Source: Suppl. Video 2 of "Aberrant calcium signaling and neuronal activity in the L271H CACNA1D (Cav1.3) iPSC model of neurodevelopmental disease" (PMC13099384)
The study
The authors use induced pluripotent stem cells (iPSCs) from a patient with a neurodevelopmental disorder who carries one copy of the L271H variant of CACNA1D, the gene for the pore-forming subunit of the L-type calcium channel Cav1.3. They turn patient and healthy-donor iPSCs into neural progenitors, midbrain neurons and cortical organoids and compare them.

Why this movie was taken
It is an example of the calcium recordings from midbrain neurons, differentiated in culture for about 30 days. Left panel (CTRL): neurons from a healthy donor. Right panel (L271H): neurons from the patient. The two lines are not isogenic. Green is Calbryte 520 AM, a calcium dye loaded into the cells that brightens when intracellular calcium rises. Cells were filmed at room temperature with a 40x water-immersion lens at 2.6 frames per second, in recordings of about 10 min. The file has only 326 frames, so the playback interval is unknown. No clock or scale bar is visible. White arrowheads mark some cells; the paper does not say why.

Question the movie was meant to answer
What spontaneous calcium activity do individual neurons show, and does it differ between control and L271H cultures?

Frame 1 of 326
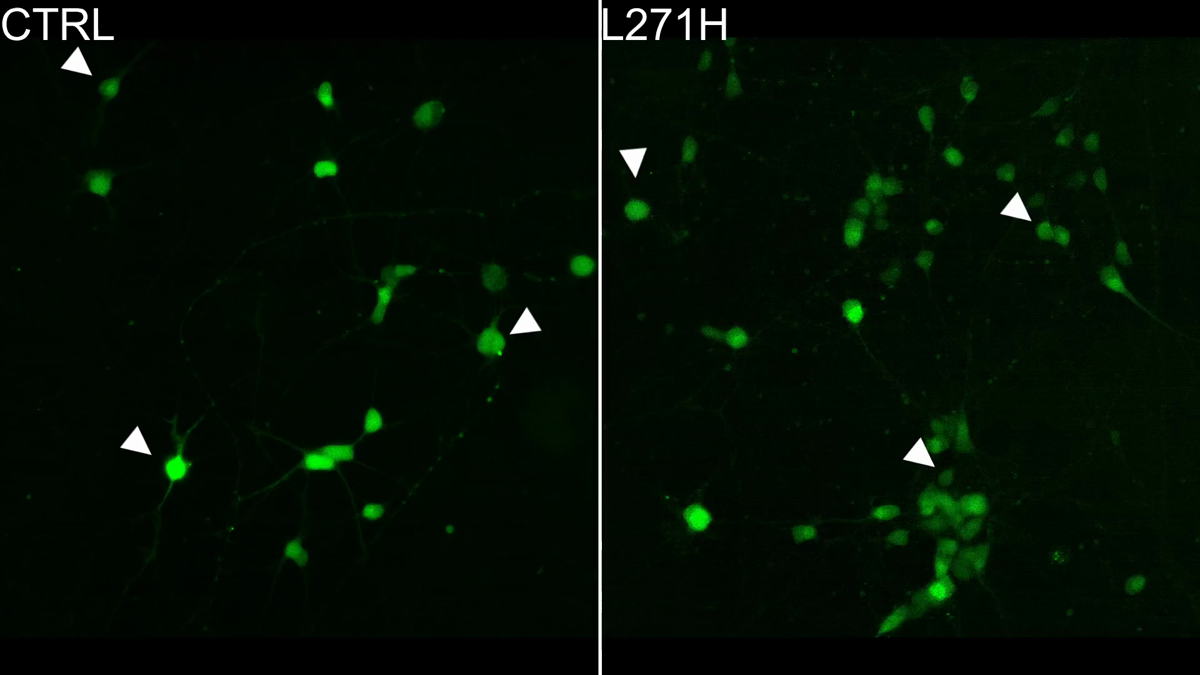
These are human midbrain neurons about 30 days into differentiation, and the question is how often, and how strongly, each one lets calcium in without being stimulated. In such neurons, depolarization opens voltage-gated channels, calcium enters, and buffers, pumps and stores bring it back down. Action potentials, synaptic input and store release can all contribute to a somatic transient. Cav1.3 matters here because it can open below spike threshold (PMC7781618) and sets pacemaker rate in lateral substantia nigra dopamine neurons of mice (PMC9177074). Several disease variants of this channel shift gating to more negative voltages in expression systems (PMC7351864). If L271H does the same, patient neurons might admit calcium closer to rest; this movie tests for altered activity, not channel gating itself.

At the start, Calbryte 520 fills somata in both cultures. Control neurons are sparse, several with branching neurites, and a thin beaded process, probably an axon, arcs between them. Patient cells are more numerous in this field, many with small somata, some packed in clusters, though neurites also extend from them. That could reflect plating or line differences as much as genotype.

Cells differ widely in brightness, but one frame of a single-wavelength dye cannot separate high calcium from heavy dye loading or a thick, rounded soma. Only changes within each cell will reveal activity.

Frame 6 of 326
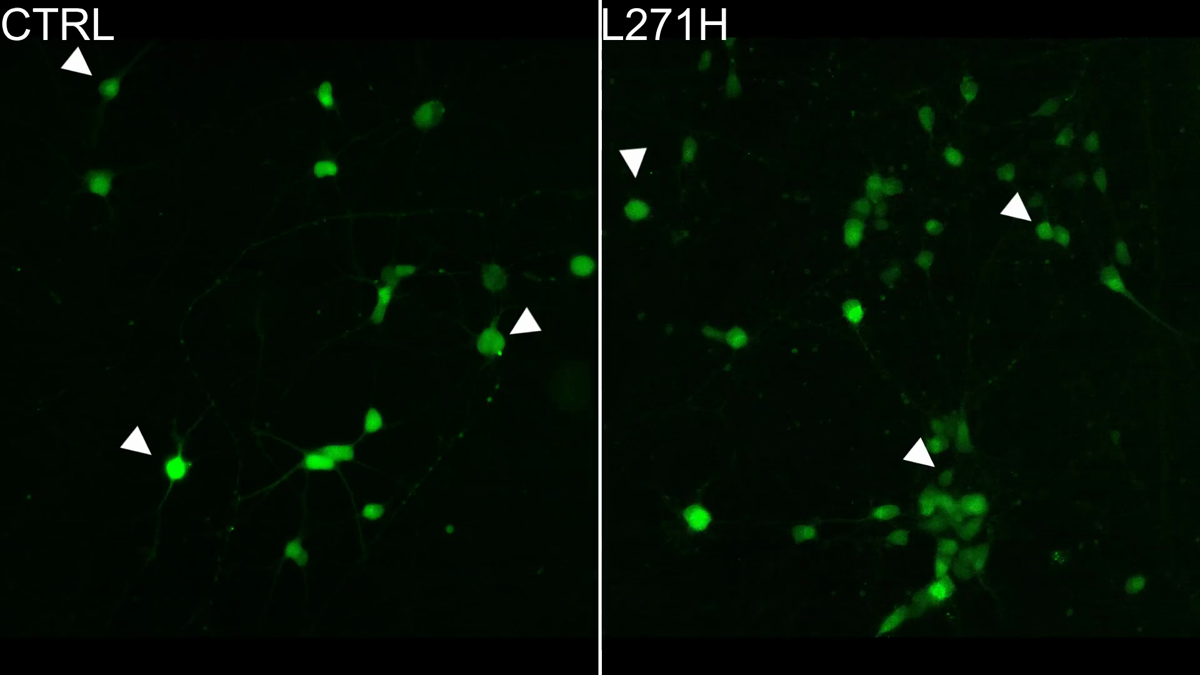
Several control neurons are already active as the movie opens, and they are clearing calcium rather than resting. The branched, marked neuron begins with its neurites lit, and these lose about a third of their signal by frame 6; the unmarked bilobed soma and the right-hand marked soma dim over the same frames. These cells were therefore probably caught on the falling side of a transient, when pumps and exchangers outpace influx. The branched soma hardly changes, but most of it sits at the display limit, so its thin neurites report calcium better.

In the patient culture, the marked neuron paired with a neighbour brightens slightly at frame 6, possibly the start of a rise. The other two marked L271H cells hold their level.

The interval is short, about 2 seconds if every recorded frame is kept and perhaps 10 if the file spans the whole recording, so silence here does not mark a cell as inactive. A steady calcium leak near rest would not show as a change in this dye, so a flat signal does not argue against one.

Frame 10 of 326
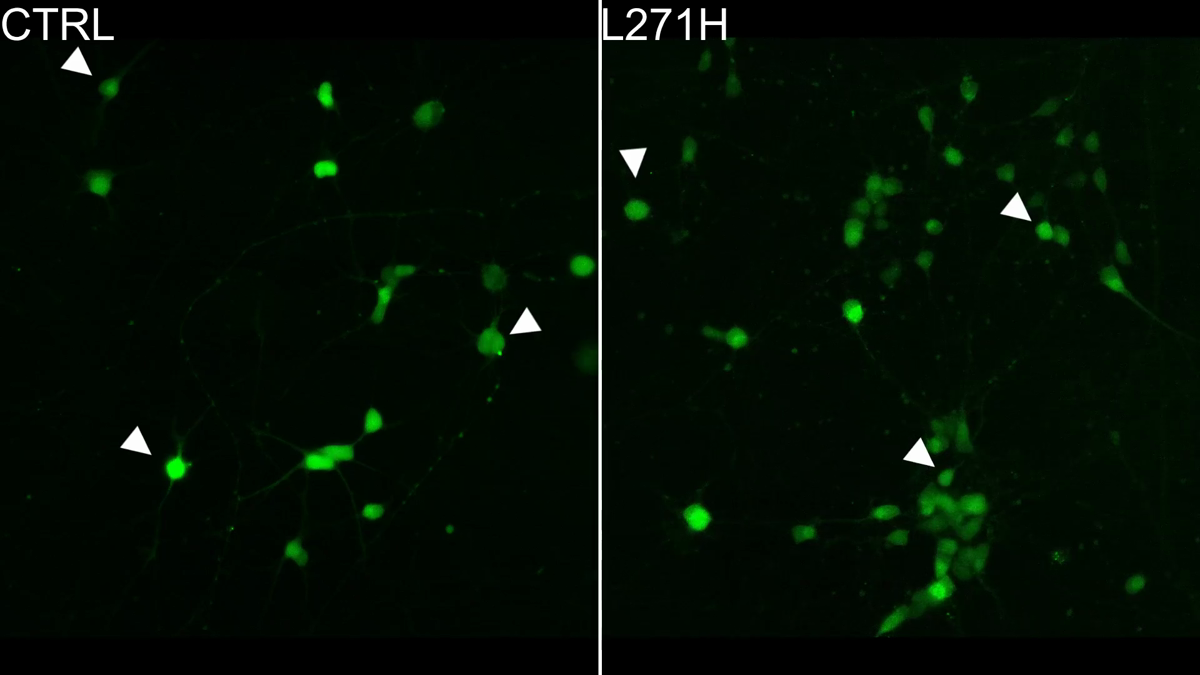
Two marked patient neurons now let calcium rise, but not together. The neuron paired with a neighbour climbs from frame 6 and peaks near frame 9, about half again as bright as before. The small soma at the top edge of the large cluster stays dim until frame 9, then doubles in brightness by frame 10. Such an abrupt onset fits a burst of action potentials opening voltage-gated channels; the paired cell's climb over several frames fits a longer spike train or added store release. Onsets three to four frames apart in distant cells give no sign of shared drive. The neighbours touching them do not brighten, so no wave spreads through the cluster, and the round marked patient cell stays at baseline.

Control neurons are active too. The branched, marked neuron lights its neurites briefly at frame 7 and has lost that signal by frame 9. The bilobed soma starts to rise at frame 8 and is strongly loaded at frame 10. Spontaneous activity is therefore present in both cultures from the start.

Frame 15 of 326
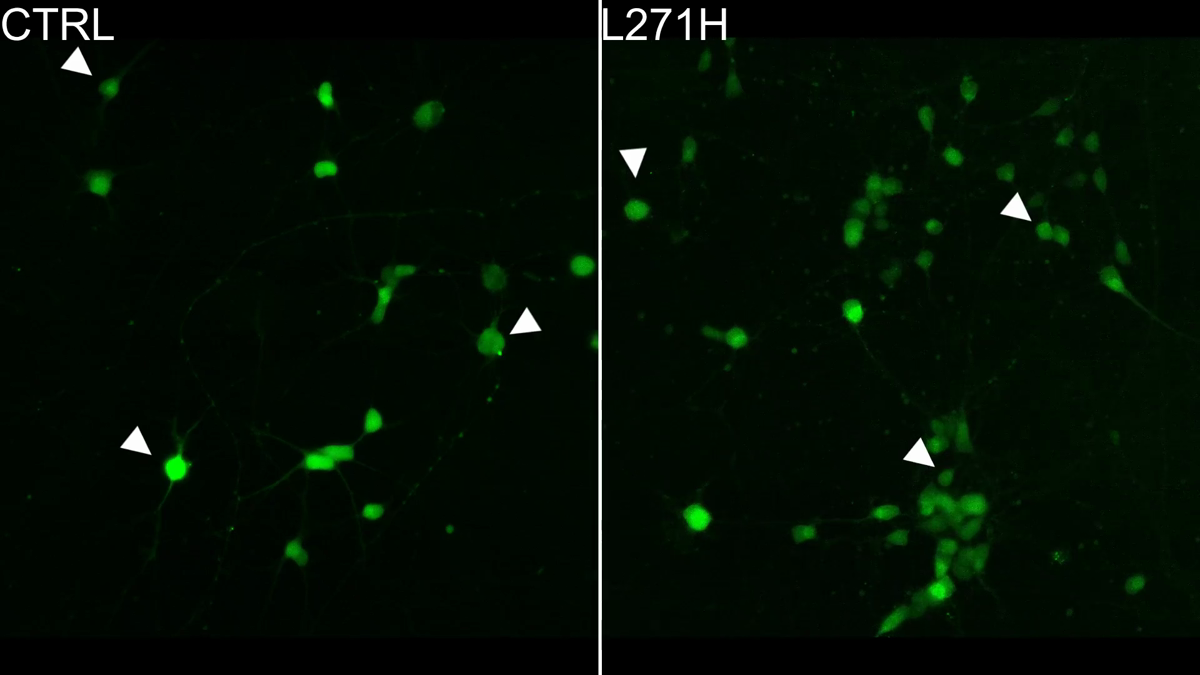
The branched, marked control neuron fires again, loading soma and neurites together. Its processes, faint at frame 10, brighten at the next frame and begin to fade at frames 14 to 15. Its soma is at the display limit over most of its area, so the thin neurites show the rise better. Near-simultaneous onset along the processes fits action potentials spreading through the cell and opening voltage-gated channels, including L-type, though store release could contribute.

The bilobed control soma peaks at frame 11 and loses most of its load by frame 15, while the branched cell is still bright, so the two keep separate time. The right-hand marked soma dims slightly, still recovering from its earlier load.

Both active patient neurons are recovering too: the cluster-edge cell and the paired cell dim over several frames toward their earlier levels. A rise followed by slower decline is typical of a transient, with pumps, exchangers and stores clearing calcium while the dye's own kinetics shape the tail. These L271H cells can therefore end an influx, and so few events cannot reveal a genotype difference.

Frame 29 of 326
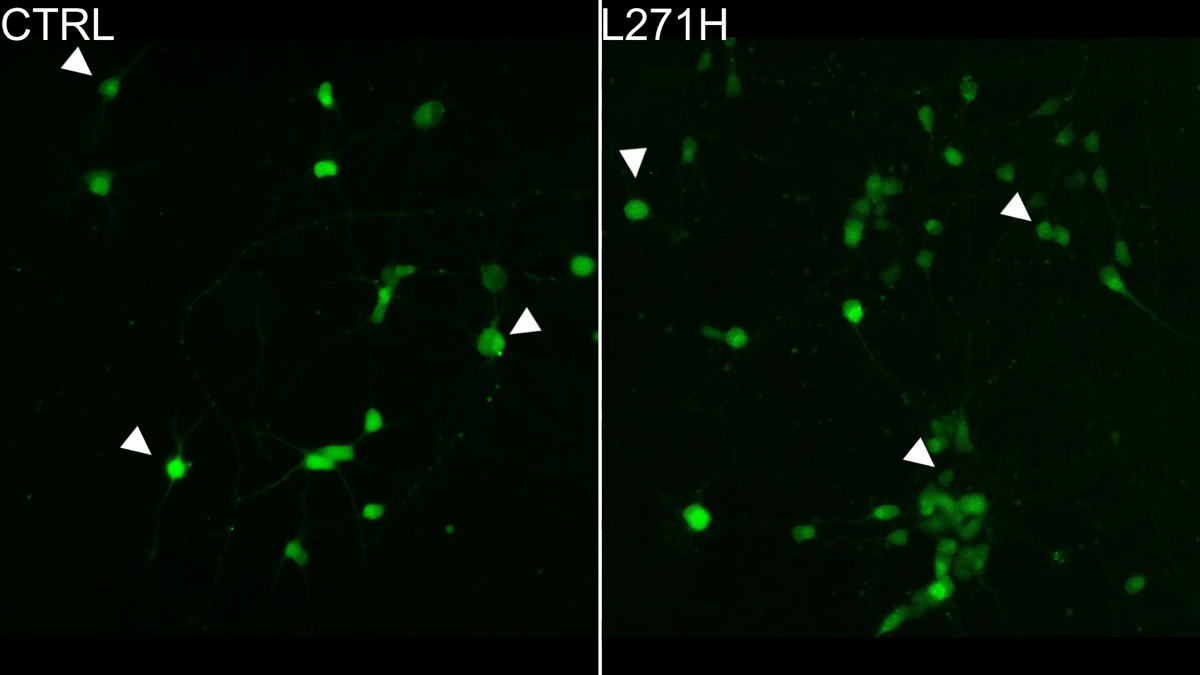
The round, isolated patient neuron now fires. It brightens at frame 20 and is about 40% brighter at frames 21 to 25, then returns near baseline by frame 29. A plateau of several frames suggests continued influx, as in a spike train, rather than one brief burst. All three marked L271H neurons have now shown a transient, each at its own time; the cluster-edge and paired cells only finish clearing theirs.

Three control neurons are cycling. The branched, marked neuron empties its neurites by frame 19, refills soma and neurites from frame 20, and fades again by frame 29. The two onsets are about nine frames apart, roughly 4 or 17 seconds depending on sampling, slow for single pacemaker spikes, so each rise probably reports a burst. The bilobed soma loads twice (frames 17 to 20 and 28), recovering between. The right-hand marked soma brightens near frames 16 to 18 and again at 29, mainly on one side, which suggests two overlapping cells with one active. Repeated rises fit intrinsic rhythm, but recurring synaptic input or store release could also repeat.

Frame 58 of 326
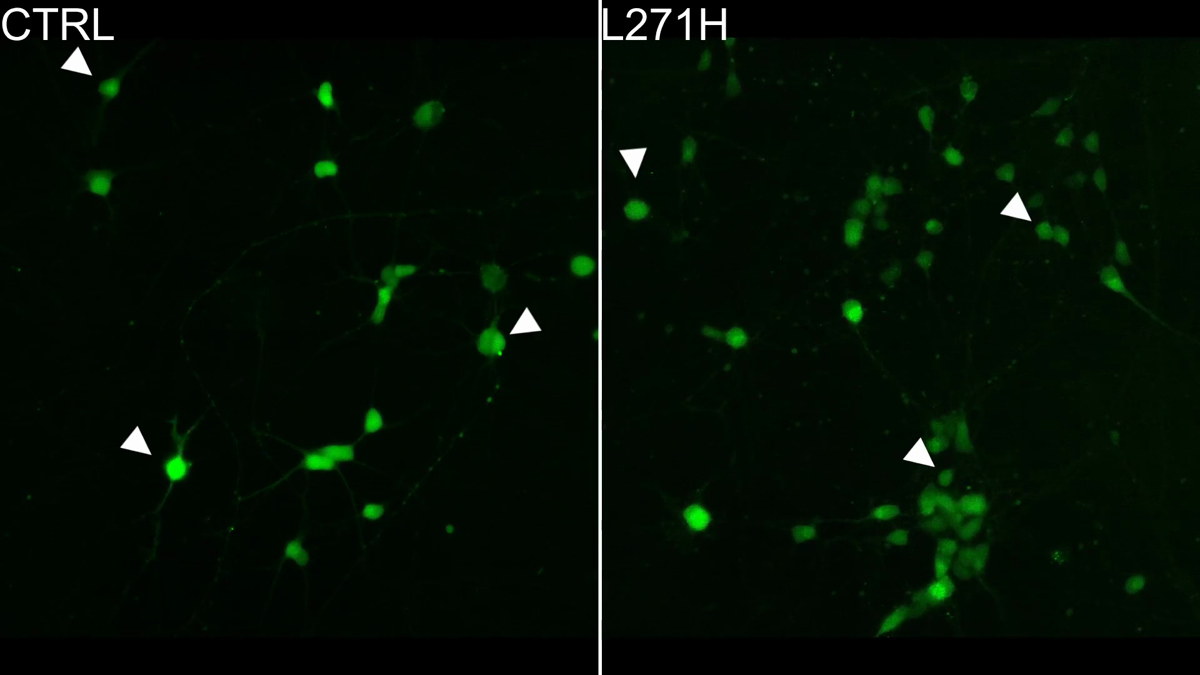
Control neurons keep cycling, each on its own schedule. The branched, marked neuron loads soma and neurites at frames 36, 46 and 58, clearing its neurites completely between events. Onsets come 16, 10 and 12 frames apart, so the cell repeats without a strict clock, as intermittent bursts driven by its own pacemaker conductances or by recurring synaptic input would. The bilobed soma is more regular, with rises near frames 40 and 52 following those near 17 and 28. The right-hand marked soma rises in single steps at frames 39, 45 and 58, and the upper marked soma shows smaller rises near 33 and 55. Two of these cells coincide at frame 58, but they do not at frames 36 or 52, so chance is enough to explain it.

In the patient culture, the marked cluster-edge neuron fires again, brightening by about 60% between frames 55 and 58, while the neighbour above it and the other two marked cells hold steady. All three marked control cells therefore repeat faster than the marked patient cells so far, though these are few cells.

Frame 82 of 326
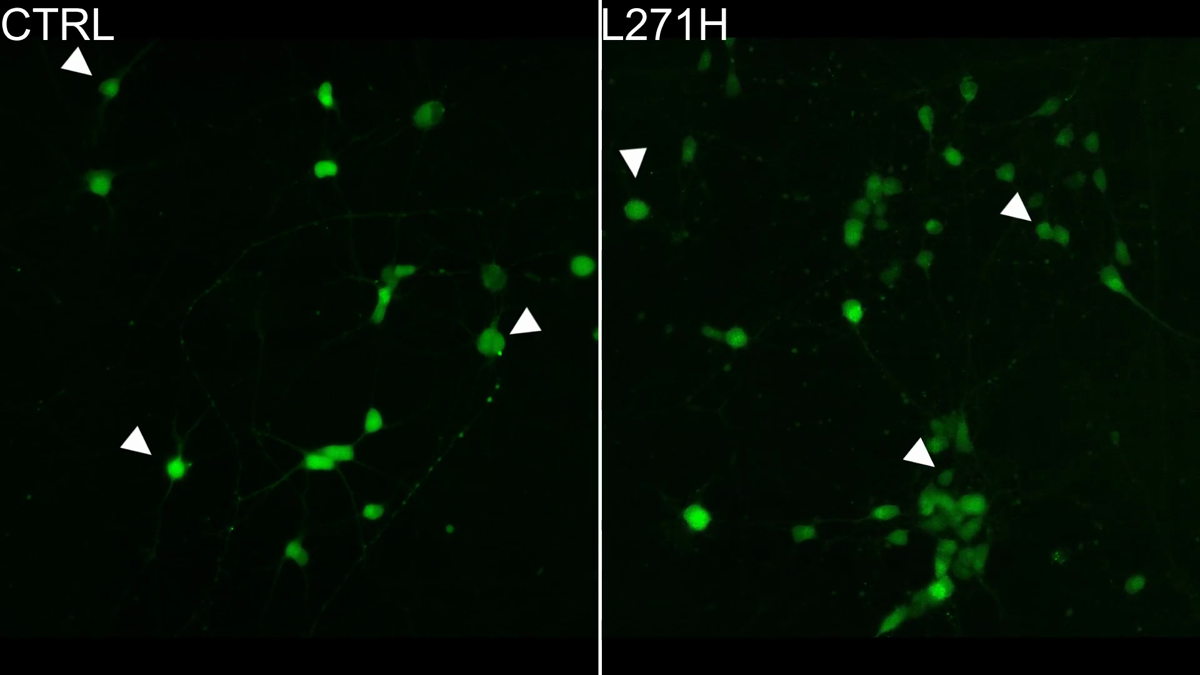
Two marked L271H neurons fire close together. The paired cell climbs from frame 66 and holds a plateau, about half again as bright, to frame 73 before recovering by about frame 79; the cluster-edge cell, having cleared its frame 58 load, fires at frame 72 and recovers by frame 82. The paired cell's load builds over several frames and the other's appears in one step, so a shared trigger is unlikely.

The branched, marked control neuron bursts at frames 65 and 74. The first fills its neurites less than at frame 58, probably reflecting fewer spikes. The bilobed soma loads at frames 64 to 65, shows a small rise near 75 and is loading again at 82. The right-hand marked soma fires at frame 74, and the upper marked soma has a run of small rises from frame 66.

The beaded control process below the right-hand soma brightens along its whole visible length from about frame 52 to 80. Other fine structures do not change with it, so a general focus shift is unlikely. Axonal calcium may be rising slowly, or that process alone may be moving into focus.

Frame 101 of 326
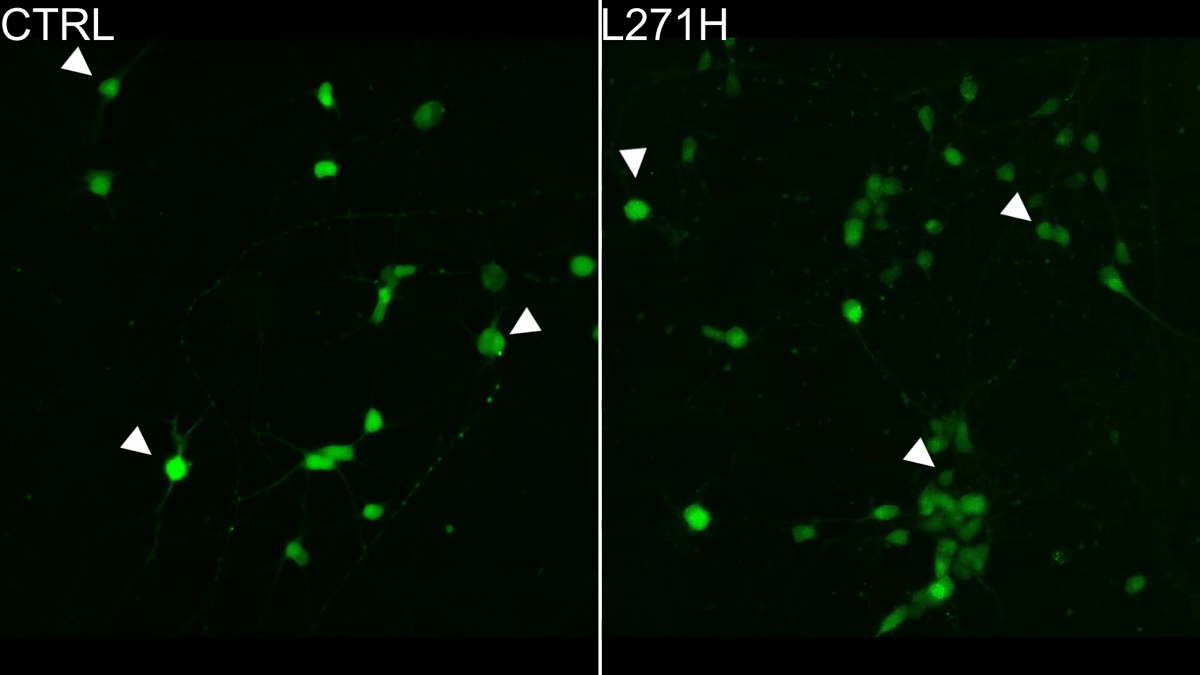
The branched, marked control neuron keeps cycling, loading soma and neurites at frames 85, 94 and 101. The neurites empty within about two frames each time while the soma takes longer. Gaps of 11, 9 and 7 frames keep the rhythm irregular. Its neighbours are active as well: the bilobed soma peaks near frame 84, drains to its low level by 95, then loads in two steps at 96 and 101; the right-hand marked soma fires at 85 and 99; and a small unmarked soma loads in steps between frames 83 and 86, then clears slowly. The right-hand and branched cells coincide at frame 85, but the next events do not, so nothing here demands shared input.

The beaded control process stays bright throughout, which argues against a brief axonal transient.

In the patient culture, the round marked neuron fires a second time, rising by about 40% from frame 98 to 100 and still bright at 101. The cluster-edge neuron has a smaller rise near frame 93 and recovers by about 99, while the paired neuron stays at baseline. L271H cells also repeat, with longer rests between events.

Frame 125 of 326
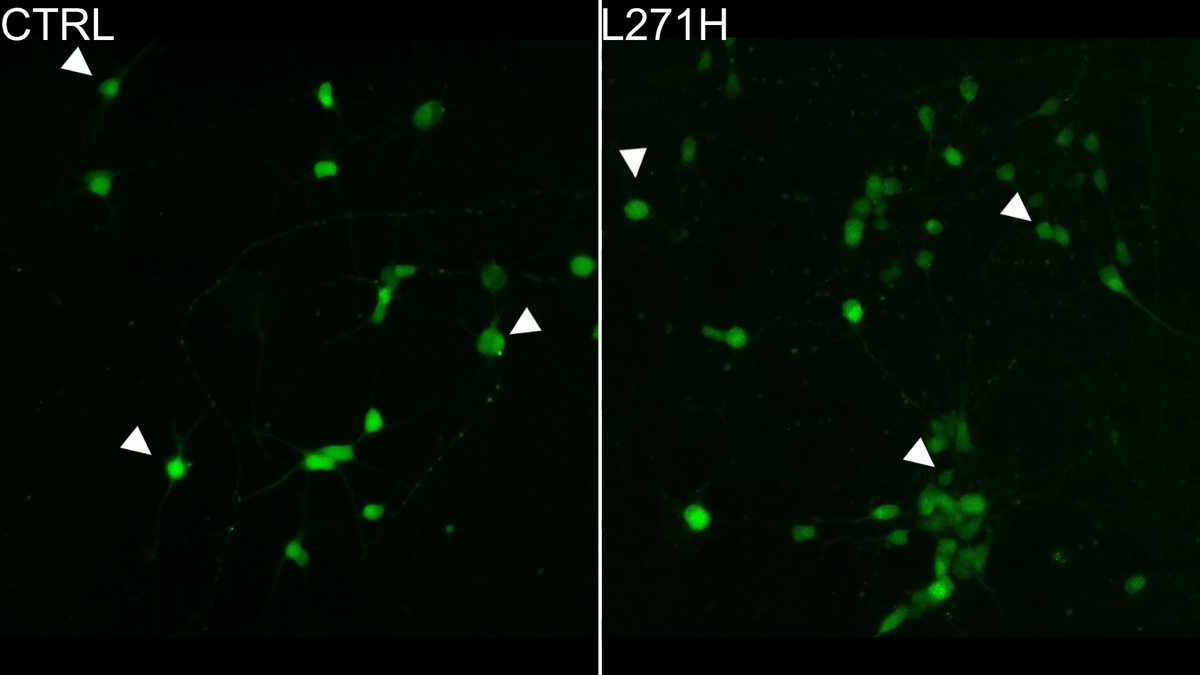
The branched, marked control neuron fires four times from frame 101 to 125: at frames 101, 107, 117 and 120. Gaps of 6, 10 and 3 frames show an uneven burst rhythm, including a close doublet. Its neurites are empty within two frames of each event, while its soma needs about eight frames to return near its low level after frame 107 and is low again at 125. Thin neurites have more membrane per volume, so they probably clear calcium faster. Soma-dominated views are therefore best read as events caught in decay.

The bilobed soma peaks at frames 103, 114 and 121, and the right-hand marked soma rises at 110, 117 and 122, neither locked to the branched cell.

In the patient culture, the round marked neuron holds a plateau to about frame 105 and is back near baseline by 111. The cluster-edge neuron fires at frames 109 to 110, about 60% brighter, and recovers by 123. An unmarked cell within the same cluster rises over frames 103 to 108 and clears by about 117. The two are offset, so the cluster is not firing as one. The beaded control process dims slowly.

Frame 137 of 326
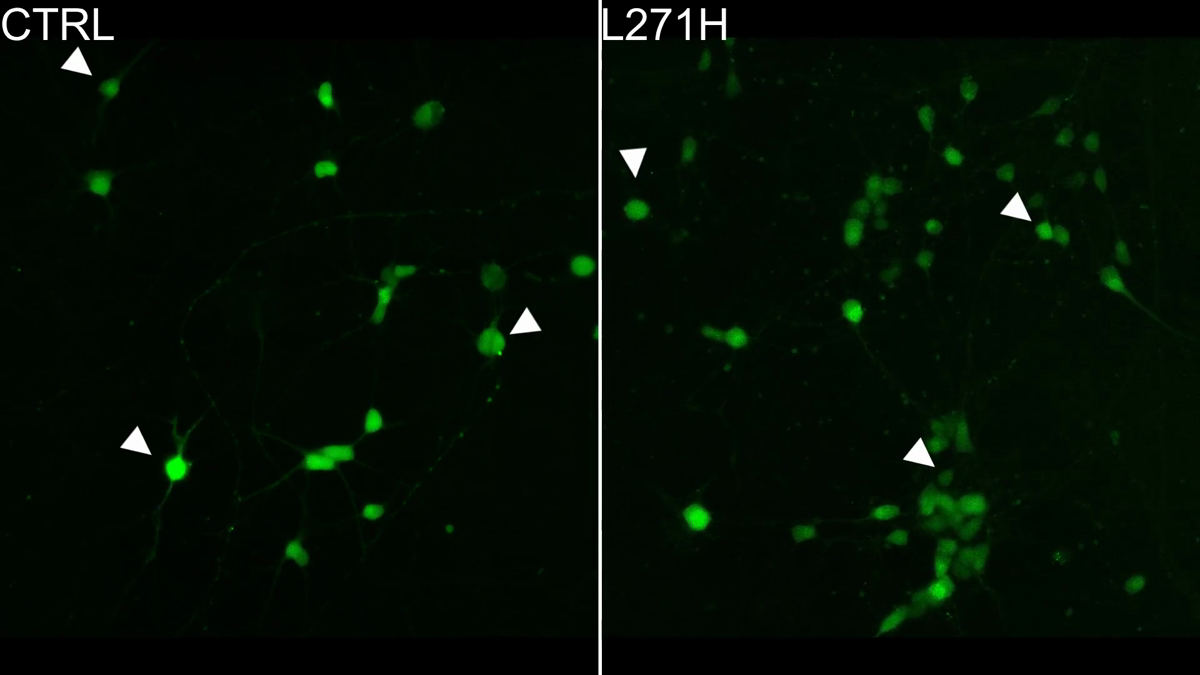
The branched, marked control neuron bursts twice more: it loads soma and neurites by frames 130 to 131, loses the neurite signal by 133 while its soma is still dimming, then loads throughout again at 136 to 137. The neurites again empty ahead of the soma, supporting faster clearance in thin processes. The second burst begins before the soma has fully recovered, so clearance probably does not set its rhythm; varying drive, intrinsic or synaptic, is likelier.

The right-hand marked soma is also active, stepping up at frame 127 and again at 133 before its first load has cleared, so calcium accumulates on its brighter side. The bilobed soma peaks near frame 132 and drains by 137, out of step with the branched cell.

In the patient culture, the marked paired neuron climbs from frame 132, is about 75% brighter at its peak near 135, and is already falling at 137, while the neighbour touching it barely changes. Contact alone therefore does not recruit that neighbour. With its rises near frames 6 and 66, this L271H cell repeats, but at intervals of about 60 frames. The other two marked patient neurons stay at baseline.

